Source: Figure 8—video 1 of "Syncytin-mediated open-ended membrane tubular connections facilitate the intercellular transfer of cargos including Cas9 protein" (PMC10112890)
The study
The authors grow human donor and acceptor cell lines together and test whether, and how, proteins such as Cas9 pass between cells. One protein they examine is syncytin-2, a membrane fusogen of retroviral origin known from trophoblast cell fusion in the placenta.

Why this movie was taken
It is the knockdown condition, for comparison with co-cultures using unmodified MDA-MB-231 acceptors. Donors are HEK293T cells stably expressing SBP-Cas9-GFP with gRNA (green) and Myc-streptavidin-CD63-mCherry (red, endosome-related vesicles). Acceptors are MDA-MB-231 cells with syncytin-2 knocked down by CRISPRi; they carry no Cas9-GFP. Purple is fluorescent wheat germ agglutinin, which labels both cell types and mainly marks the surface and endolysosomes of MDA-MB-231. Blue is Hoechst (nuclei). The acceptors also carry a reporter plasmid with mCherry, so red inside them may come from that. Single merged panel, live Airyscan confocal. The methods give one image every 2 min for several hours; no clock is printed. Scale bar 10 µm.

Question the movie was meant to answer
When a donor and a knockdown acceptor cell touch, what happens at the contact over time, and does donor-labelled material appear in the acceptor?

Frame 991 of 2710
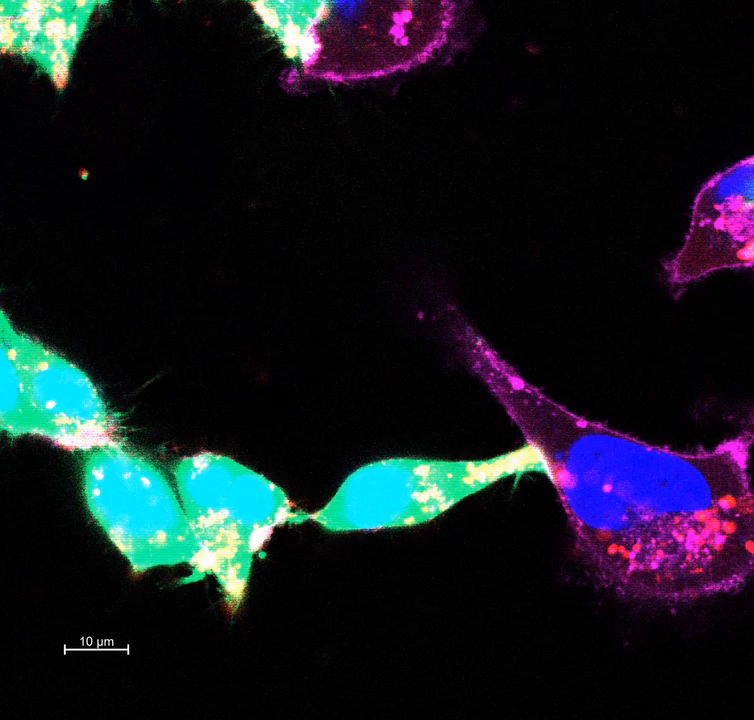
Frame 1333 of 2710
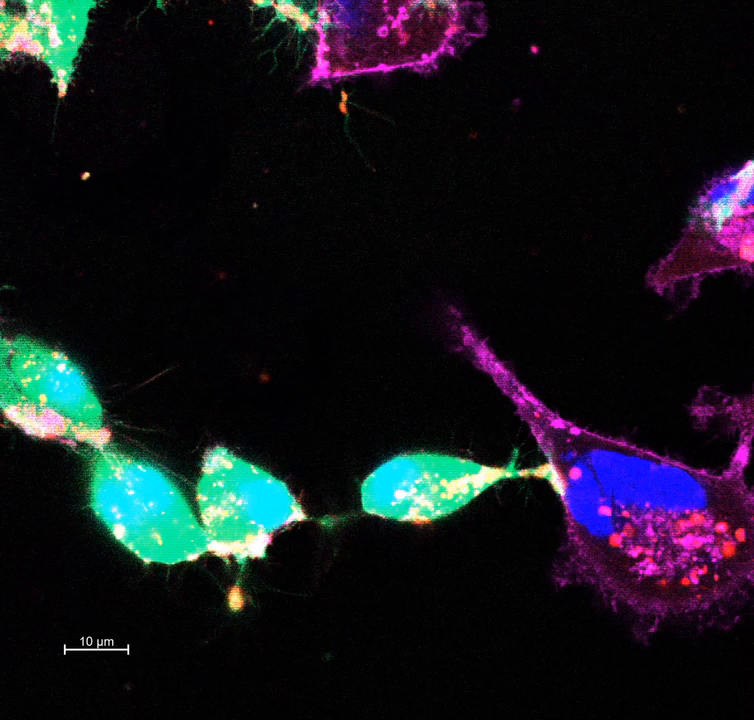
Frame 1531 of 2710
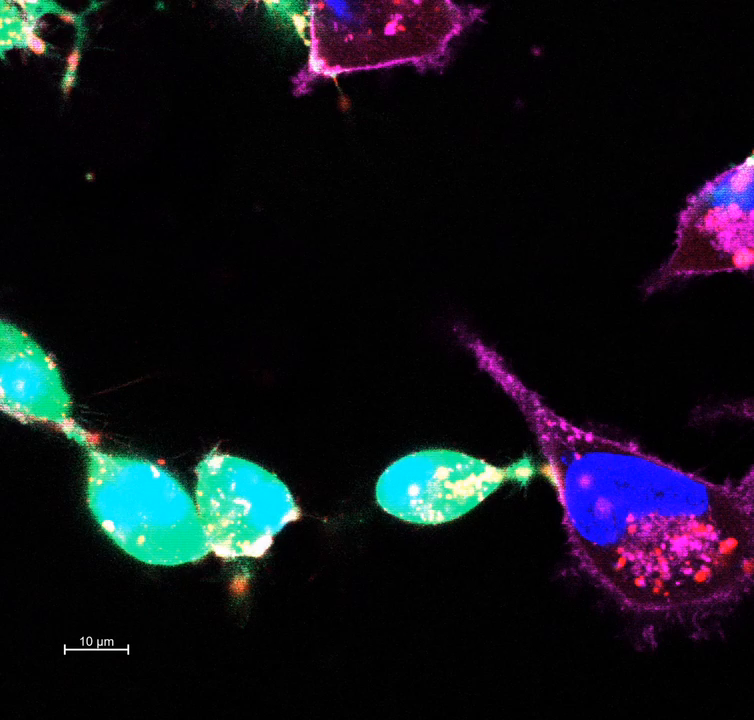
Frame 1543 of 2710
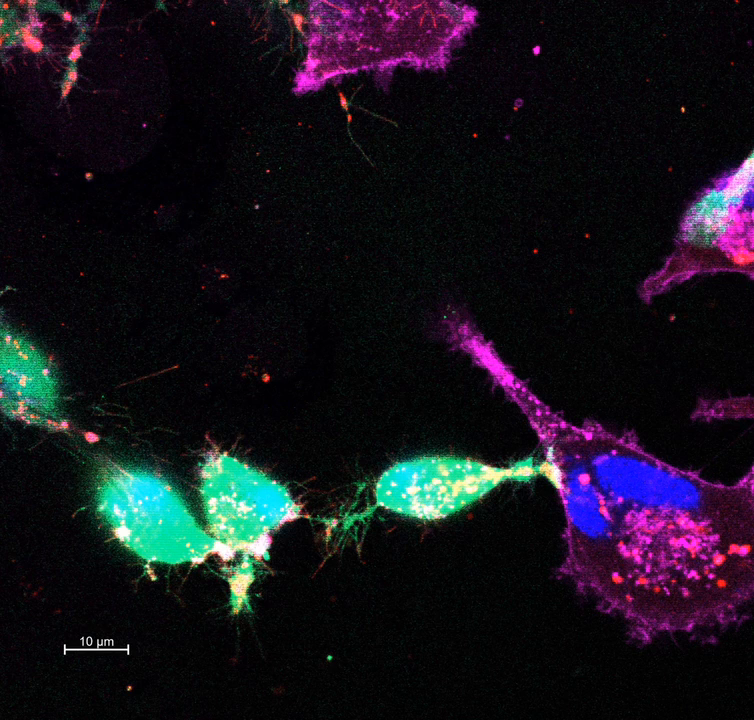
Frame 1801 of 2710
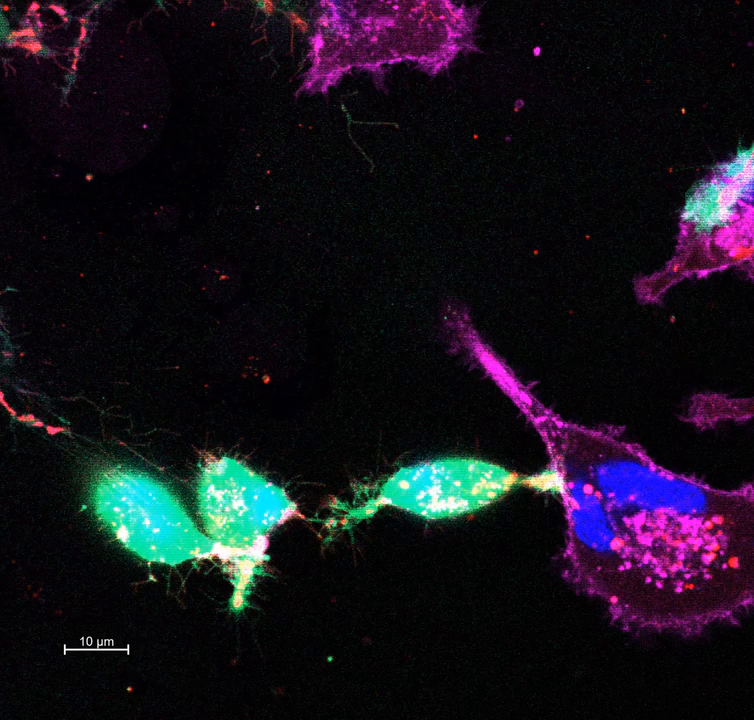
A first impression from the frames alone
Donor CD63 endosomes stay on the acceptor-facing side even when the cell builds a large rear lobe. Frames: bright CD63/Cas9 puncta crowd between the donor nucleus and the link from about 991 on, while the rear lobe (2392-2701) fills with diffuse Cas9-GFP and holds few puncta, apart from one or two large bodies near the back of the nucleus. Known: late endosomes are usually positioned by microtubules around the centrosome. Inference: the centrosome-endosome axis may be locked toward a long-lived contact although the contact does not open, separating endosome polarization from fusion. This is a whole-cell pattern, distinct from enrichment at tips.

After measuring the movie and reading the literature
Endosomes sit on one side of the nucleus
In one donor cell the endosomes stay on the side of the nucleus facing its long-lasting contact while a new lobe at the back stays almost empty, but two neighbours without such a contact are also lopsided, and only 3 of 6 contacting donors examined face their partner.

The claim is that a donor cell, linked for hours to a syncytin-2-depleted acceptor, keeps its endosomes on the contact side even after growing a rear lobe, and that the contact may lock the centrosome-endosome axis. The mechanism cannot be tested: no movie labels centrosomes or microtubules, and there is no stack of this cell.

The pattern is real in this one donor. In frames 2340-2606, 7.6 puncta lie in front of the nucleus and 2.0 behind, although rear cytoplasm is twice as large (1422 vs 685 px); density differs about eightfold. The ratio is 5 to 10 across thresholds, and the lobe holds 0-3 puncta in 19 samples, about 72 min if images are 2 min apart. Two corrections: the bias is already present by 486-546, and until about 2330 there was little cytoplasm behind the nucleus, so only the lobe period is a test. Green is near saturation, and displayed red mixes CD63 with WGA.

The contact-lock reading is not supported. Scored identically, 2 of 2 non-linked neighbours are also one-sided: median 95% of red signal in 71% of area and 81% in 53%, against 90% in 66% for the linked donor, and their directions persist too. They touch each other, so they are not isolated controls. Contact also fails to set the direction reliably: 3 of 6 contacting donors face the partner. The main donor and two Figure 4 donors do, the latter by eye. One Figure 4 donor and the Figure 6 donor do not. Nor does the donor in Figure 5C, where the cloud lies mainly on the far side of a stained nucleus.

Some results go the other way. In the lobe period the linked donor is more polarized than its neighbours (excess over area 0.40 vs 0.25 and 0.29), and it holds direction more steadily than one of them. With six cells a weak contact bias cannot be excluded.

The best explanation is ordinary: late endosomes gather in a cloud beside the nucleus near the microtubule-organizing centre, as described across cell types (PMC4930482), and a recent protrusion has not been populated. That the cloud here marks the centrosome, and why the lobe is empty, are inferences. Contact-led orientation is itself established at immune synapses (PMC7177964).

The source passages found do not discuss donor endosome polarity, and Figure 8A crops to the contact and ends at 270 min, before the lobe. What remains new is one cell's example. Interest is low.

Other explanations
1. Contact-locked centrosome-endosome axis (first reader). About 8%. For: steady direction for 44 samples and retention when the lobe forms; 2 Figure 4 donors compatible by eye. Against: 3 of 6 contacting donors not facing, including Figure 5C with a stained nucleus; 2 of 2 non-linked donors similarly one-sided and persistent. Centrosome never imaged. Figure 5C and the Figure 4 donors touch unmodified acceptors, so a rule limited to non-fusing contacts is tested only by the main donor and the Figure 6 donor (1 of 2).
2. Mechanical: tension from the link leaves the nucleus behind and the organelles in front. About 8%; may add to the best explanation. For: nucleus at 0.20-0.28 of cell length while stretched, about 0.4 as the cell rounds up. Against: bias persists at about 0.6 with the lobe present and the link thinning. Force untested.
3. Optical: rear endosomes out of the plane, or the lobe too thin. About 4% as sole cause. For: one displayed plane. Against: lobe bright in green, density ratio 5-10 across thresholds in 19 samples. A stack was not available.
4. WGA in the red display. Does not alter the conclusion, since WGA also labels endolysosomes, but 'CD63' alone is not shown.

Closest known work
Nearest: PMC4930482 (opened). CD63 late endosomes and other vesicles cluster in a perinuclear cloud near the MTOC in many cell types, with only a fraction in the periphery. Same: compact cloud, sparse periphery. Differs: no partner cell, no orientation question. Left as new: only that one cell's cloud pointed at a non-fusing contact for hours and did not enter a new lobe.
PMC7177964 (opened): review; multivesicular bodies converge on the MTOC, which turns to the immune synapse. Same idea as the first reader's; differs in being lymphocytes with receptor signalling.
PMC8291706 (opened): lysosome position in donor cells affects contact-dependent transfer; position is radial, not direction to the contact.
PMC2930853 (abstract only): fly germline stem cell centrosomes orient toward an E-cadherin contact.
PMC8938454, PMC9452499 (abstracts only): motor adaptors that set lysosome position.

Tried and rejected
Full-frame analysis of every time point returned no output, probably a time-out; replaced by a cropped, subsampled version.
Raw counts about the nucleus exaggerate polarity before about 2330; replaced by densities and the lobe period.
My first comparison used a chosen best axis for the neighbours but a fixed axis for the main donor, which favoured my reading. It was redone with the same scoring for all three cells; the conclusion held, but the main donor is more polarized in the lobe period.
Outlines for neighbours and other-movie donors are hand-drawn and approximate, exclude tubes, and include WGA. Other movies lack Hoechst, so the cell centroid was used. Two Figure 4 donors, merged or cut by the frame, were judged by eye.
GFP brightness comparison between regions was rejected because of display saturation.

